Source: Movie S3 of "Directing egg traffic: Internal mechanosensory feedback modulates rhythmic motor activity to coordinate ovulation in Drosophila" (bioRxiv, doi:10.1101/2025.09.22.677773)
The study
The authors examine a pair of multidendritic neurons (mdn-LO), one in each lateral oviduct of adult female Drosophila, whose axons project to the abdominal neuromeres of the ventral nerve cord (VNC), and ask what part they play in egg transport.

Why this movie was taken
It is the cut-nerve counterpart of a recording with the nerve intact. In a dissected preparation in saline, the median abdominal nerve, which connects oviduct and VNC, was severed, and the VNC was imaged while the oviduct contracted spontaneously. According to the text, tmc-expressing neurons carry the calcium sensor GCaMP7s (brighter when calcium rises); the axon endings of the mdn-LO neurons lie in the abdominal part of the VNC, and other tmc-expressing processes also enter the VNC. Single panel, confocal; the display appears pseudocoloured, probably dark purple for low and yellow to red for high signal (no key given). 300 frames, 512 by 512 pixels; frame interval and scale not stated. No labels in the frames.

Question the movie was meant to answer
With the nerve cut, what does calcium signal in these axons within the VNC do over time while the oviduct contracts?

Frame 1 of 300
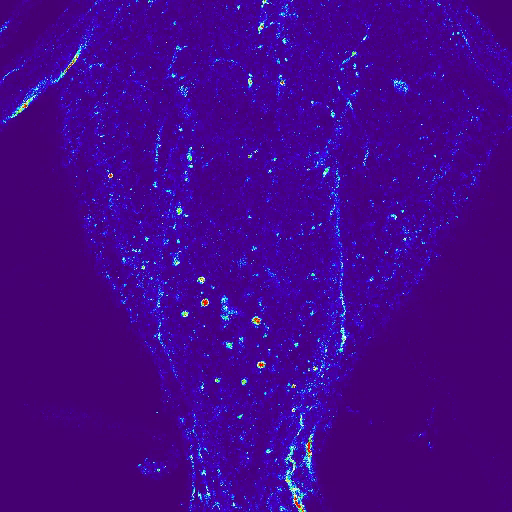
The tapering tissue is the ventral nerve cord, probably narrowing toward the abdominal tip, where the median abdominal nerve would normally leave for the reproductive tract. In the intact fly, each lateral oviduct carries one mdn-LO neuron whose axon runs through that nerve to endings in the abdominal neuromeres. Multidendritic neurons elsewhere often sense stretch, so a contracting oviduct could plausibly depolarise these cells; spikes reaching their endings would open voltage-gated calcium channels, and GCaMP7s would brighten. Here the nerve is cut, so the oviduct can still contract but its spikes should not reach the cord. Any activity that remains must arise within the cord, in other tmc-expressing axons, or from the injured axon stumps.

At the start, GCaMP7s signal is sparse and low across most of the cord. Thin longitudinal processes run along both sides, and the strongest fibres lie on one side of the narrow end, with another bright process in a nerve at the anterior flank. Compact bright spots in the abdominal region could be axon varicosities, fibres cut in cross-section, or small cell bodies; which belong to mdn-LO cannot be told. A single frame also cannot separate high calcium from abundant sensor, so this is the baseline against which change must be judged.

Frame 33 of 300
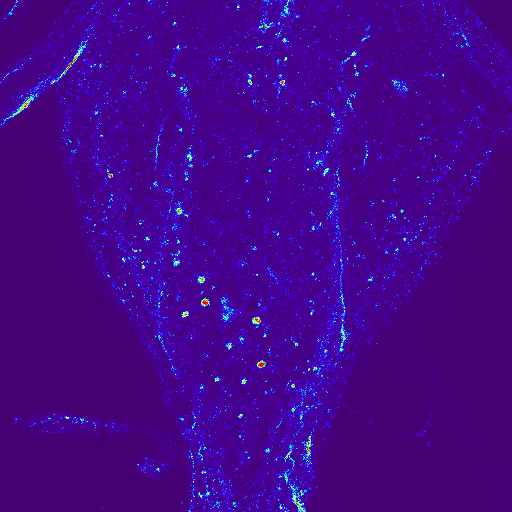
The axons within the cord stay mostly quiet: the longitudinal processes, the compact abdominal spots and the nerve at the anterior flank lose only a little GCaMP7s signal, with no wave spreading forward from the narrow end. This fits cord axons that receive no spikes from the oviduct, although its contractions are not visible here.

The strong fibres on one side of the narrow end dim by about a quarter, mostly within the first ten frames, and do not recover. If these are cut axons, they may be pumping out calcium that entered at the injury, or a brief discharge may be ending. However, midline puncta at the anterior end, far from the cut, fall over the same frames, so the cause may instead be an early discharge that ends, or the tissue settling or bleaching as imaging begins.

Outside the cord, a strand on the opposite side, faint until now, becomes about three times brighter between frames 29 and 33 without changing its outline. It could be a peripheral nerve, possibly a severed one, with rising calcium, or one lifting into the optical section. Nothing inside the cord brightens with it.

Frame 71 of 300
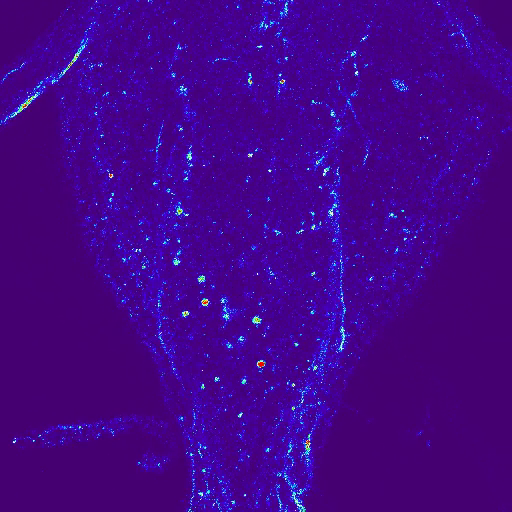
One axon, or a small group, on one side of the cord becomes active and stays so. At frames 41 to 43 GCaMP7s signal steps up by roughly 40% in a row of puncta crossing from one longitudinal tract toward the midline and in puncta along that tract. A thin fibre running back from the branch to the narrow end rises by about 20% in the same few frames, while the fibres flanking it and the opposite tract do not change. Such a selective, simultaneous rise is what a train of spikes would do to one axon and its varicosities, and a focus shift would hardly pick out a single fibre along its whole length. The rise is too fast here to show which end led.

The signal then declines slowly but stays high to frame 71, so calcium entry probably continues. A few puncta on the opposite tract brighten more weakly and gradually from about frame 60. With the nerve cut, oviduct spikes should not be the source; the axon may be driven within the cord, belong to another tmc-expressing input, or be a severed stump firing on its own.

Most other axons stay quiet, while several compact abdominal spots dim slowly, probably through bleaching or a depth change. The strand outside keeps its new brightness as it straightens and then tilts. It is probably a loose nerve, and the movement does not settle whether calcium rose in it.

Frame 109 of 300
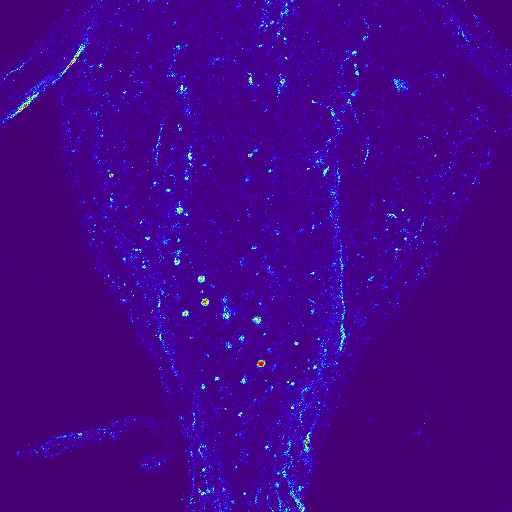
The active axon now falls quiet. Its crossing branch, the puncta on the adjoining tract and the thin fibre leading back to the narrow end hold a raised GCaMP7s level, slowly declining, until about frame 102, then drop together over the next few frames until the branch is almost gone at frame 109. The whole axon losing signal at once, after about sixty frames of elevation, fits the end of a long bout, with calcium pumped out once entry stops. Bleaching is too gradual to explain the drop, and the flanking fibres show no comparable step, which argues against a shift in focus.

The few opposite-tract puncta that had brightened also fade back, but gradually and without a matching step, so the two sides do not share one drive. Most other tmc-expressing processes stay near their earlier level, and several compact abdominal spots keep dimming slowly, as bleaching or settling tissue would make them.

The strand outside keeps tilting at an unchanged brightness, which suggests passive movement in this interval.

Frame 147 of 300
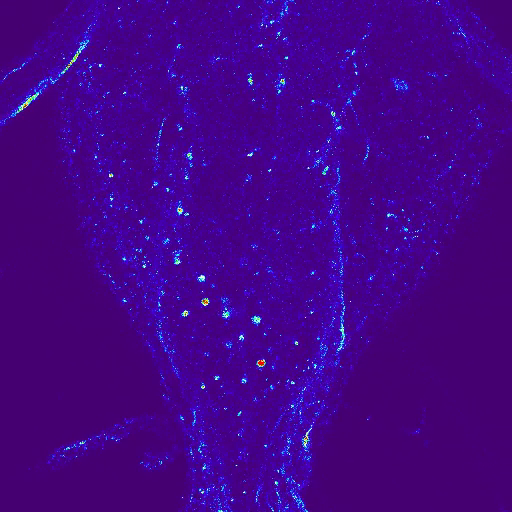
The axon that had gone quiet makes two or three weaker attempts before stopping. GCaMP7s signal in the crossing branch and its tract puncta rises partly around frames 113 to 115, 127 to 129 and 138 to 143, each time to roughly half of the earlier elevation. It then drops at frames 144 to 146 to the lowest level so far, and the fibre leading back to the narrow end falls with it. These look like short bouts of calcium entry, so the drive, whatever its source, weakened before it ended.

A separate punctate process at the anterior midline brightens by about half around frames 125 to 130 and fades by about frame 145, so it probably reports local activity in another tmc-expressing axon.

The other tmc-expressing axons show no coordinated rise. Some compact abdominal spots continue to dim, while the brightest stays near the top of the display, where small rises could be hidden. Selective bouts without a volley across both sides fit activity that arises without oviduct input, although the oviduct is not in view to check.

The strand outside tilts further and its visible length shortens, as expected of a loose nerve drifting out of the optical section.

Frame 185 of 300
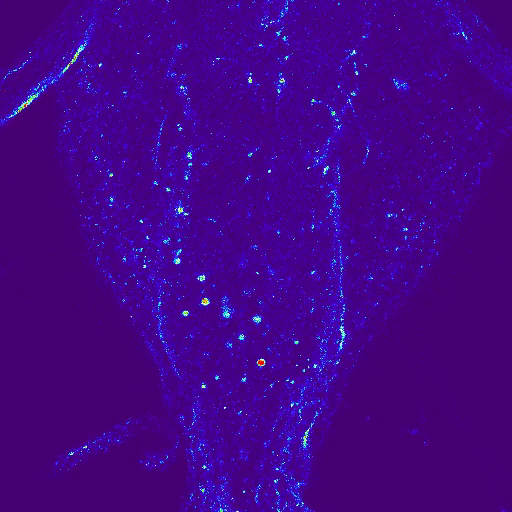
The tmc-expressing axons in the cord stay quiet, now including the axon that had been active: its crossing branch and tract puncta remain near their lowest GCaMP7s level. Both longitudinal tracts and the narrow-end fibres change little, and their small fluctuations are not shared. A volley arriving from the oviduct should have raised calcium in many varicosities of an axon together, so the lack of any such rise fits endings disconnected by the cut. The steady tracts also argue against a slow calcium overload from injury. Some compact abdominal spots dim a little further while others hold, which is more likely bleaching or a depth shift than a change in firing.

The short fibre at the narrow end is seen over a slightly longer, curved stretch by frame 185, without a clear rise in peak signal. This is more likely a small shift of the tissue through the optical section than firing. The loose strand outside the cord remains visible and tilted, a little shorter and dimmer than before, consistent with slow drift out of focus.

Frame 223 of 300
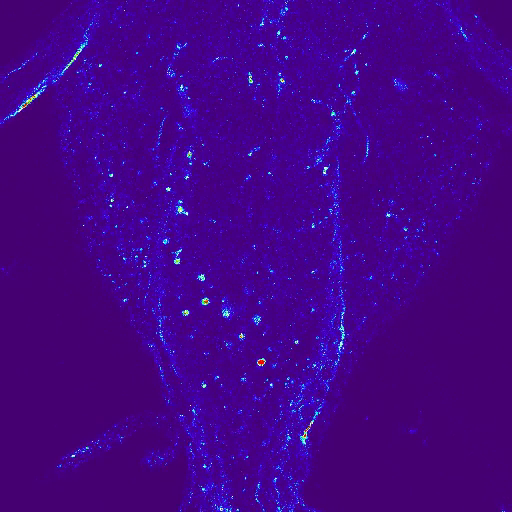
The cord's tmc-expressing axons still show no shared calcium rise. GCaMP7s signal in both longitudinal tracts and most compact abdominal spots stays near its earlier level, and no wave spreads from the narrow end, as expected if oviduct spikes cannot reach these endings. Two neighbouring abdominal spots even change in opposite directions, one becoming brighter and more compact while the other dims. That argues against a common input and suggests they sit at slightly different depths as the tissue settles.

The short fibre at the narrow end is the clearest change: it gradually becomes a thinner, straighter line with a higher peak signal. A slow calcium rise in one axon, perhaps an injured stump, is possible. However, nearby thin fibres also become more distinct, and the tract ahead does not brighten with it, so the fibre has more likely moved into the optical section. This weakens the case that its early dimming reflected calcium being cleared.

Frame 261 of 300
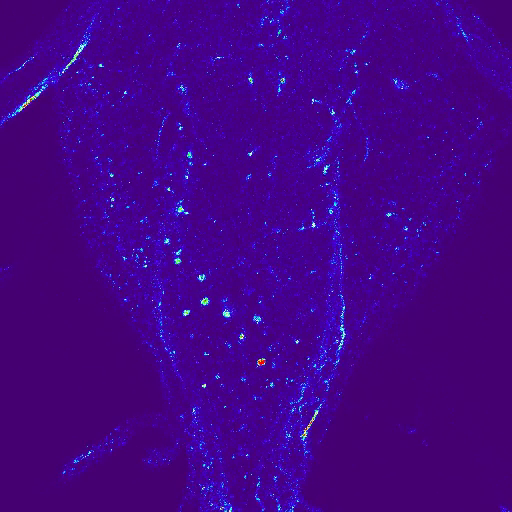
The axon that was active earlier in the recording has a second bout. Between frames 234 and 237 GCaMP7s signal jumps by roughly 40% in the crossing branch and in puncta along the adjoining tract. The thin fibre running back from them to the narrow end rises by about 15% in the same frames, while its flanking fibres and the opposite tract stay level. A fast rise, slower decline and shared timing along one fibre are what GCaMP7s should show when spikes let calcium into several varicosities together. The signal peaks until about frame 242, then decays without returning to its earlier level, leaving puncta on the branch still raised at frame 261.

The same set of processes switching on twice makes activity of one axon, or a small bundle, much more likely than a focus shift. The onset is simultaneous along its length at this frame rate, so it does not show whether the spikes began at the narrow end or within the cord. The severed oviduct nerve should not carry them from the oviduct. A source within the cord, another tmc-expressing input or an injured stump is possible, and whether the axon is mdn-LO is unknown. The sensor and at least this axon still respond.

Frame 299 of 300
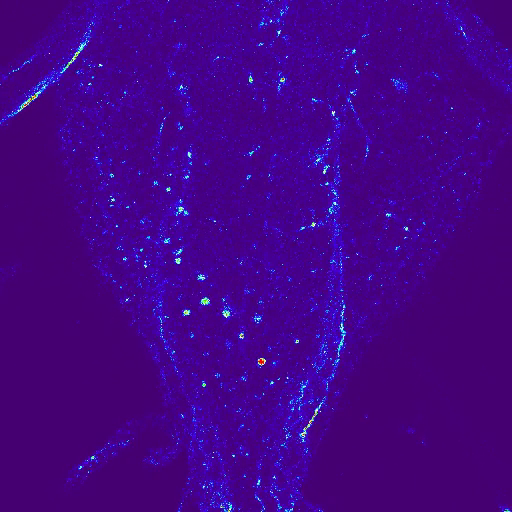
The recently active axon does not switch off completely. Its crossing branch and tract puncta hold GCaMP7s signal above their level before the second bout, with small fluctuations but no new sharp rise, so weak calcium entry may continue. This makes the activity sustained and irregular rather than a regular rhythm.

At the anterior midline the punctate process that brightened earlier does so again, by about half, around frames 285 to 292, then fades within a few frames. The crossing branch does not jump with it, so the two are probably driven separately. The other tract, most compact abdominal spots and the narrow-end fibre, which keeps its thin, straight form with a slightly lower peak, show no shared calcium rise.

Across the movie, no volley engages both sides of the cord together, as expected if mdn-LO endings depend on spikes carried from the oviduct by the median abdominal nerve. But the cord is not silent: one axon on one side has two clear bouts. Contractions are out of view and mdn-LO cannot be identified, so whether that axon is another tmc-expressing neuron or a severed mdn-LO stump is not established.

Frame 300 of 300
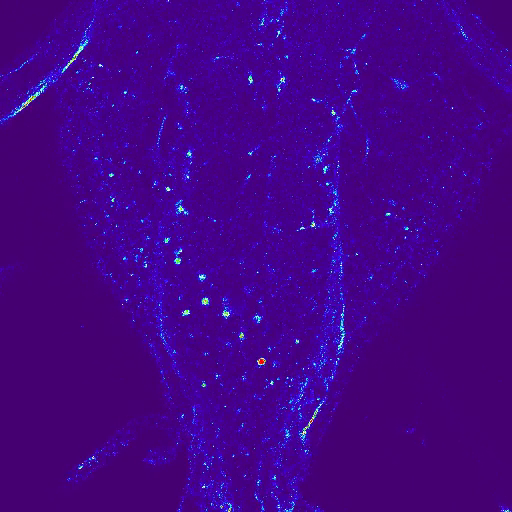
The tmc-expressing axons do not visibly change in this last single-frame step. GCaMP7s signal in both longitudinal tracts, the narrow-end fibre, the compact abdominal spots and the puncta on the crossing branch stays within frame-to-frame flicker. One frame is too short to reveal a new bout or its decay.

The recording therefore closes with most of the cord's axons quiet, consistent with endings cut off from oviduct drive, while the one axon that had bouts keeps slightly raised calcium. Spikes were not recorded, and the movie does not show which axons belong to mdn-LO.

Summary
Each lateral oviduct carries one mdn-LO neuron, whose axon normally reaches the abdominal cord through the median abdominal nerve. Oviduct stretch could plausibly excite it, and spikes reaching its endings would raise calcium and brighten GCaMP7s. The oviduct contracts by its own muscle rhythm when isolated from the nervous system [PMC1526757], so cutting the nerve should leave contraction intact but keep its spikes from the cord.

Most tmc-expressing axons stay quiet, and no rise engages both sides together. One axon, or a small bundle, on one side is the clear exception. At frames 41-43 its crossing branch and tract puncta step up by roughly 40%, and a fibre continuing from them to the narrow end rises by about 20%. The signal stays raised until about 102, falls by 109, recovers partly up to 143 and drops at 144-146. A second bout starts at 234-236, decays from about 242 and leaves the branch above its earlier level to frame 300. Flanking fibres and the opposite tract show no matching steps.

Smaller events are a weak, gradual brightening of a few puncta on the opposite tract (about 60-100) and brief rises at the anterior midline (125-130 and 285-292). Strong narrow-end fibres dim within ten frames, and a strand outside the cord brightens at 29-35 before it tilts. Several compact spots dim slowly.

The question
The movie answers partly. With the nerve cut, signal in most tmc-expressing axons stays near baseline or drifts down, and no regular rhythm or two-sided volley appears. However, the cord is not silent, because one axon has two clear, one-sided bouts. In the study's intact-nerve recording, bouts of similar step-like shape and relative size recruit branches on each side in turn, at least five times in 300 frames. The contrast is therefore fewer bouts confined to one side, not an absence of activity, and it rests on one preparation each.

Fewer bouts are what mdn-LO endings should show if oviduct spikes drive them. The remaining bouts could come from another tmc-expressing input, drive within the cord or a spontaneously firing stump. mdn-LO cannot be told apart here, contractions are out of view and frame timing is unknown, so the movie does not show how calcium relates to contraction.

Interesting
1. The same axon switches on twice without oviduct input, from the narrow end to a crossing branch. I am fairly confident this is calcium, since flanking fibres stay flat, but not about its source; the onset is too fast to show direction. Single-cell labelling, faster imaging, and tetrodotoxin or cutting the remaining nerves would test this.

2. The strand outside the cord brightens about threefold within a few frames in an unchanged outline, then slowly tilts. A calcium rise in a severed nerve and lifting into the optical section are both possible. A calcium-insensitive red marker would separate them.

3. Narrow-end fibres dim early. Clearing of calcium that entered at the cut is possible, but confidence is low: anterior midline puncta fall too, and the intact-nerve recording also starts with a decline. Imaging labelled mdn-LO axons through the cut would test it.

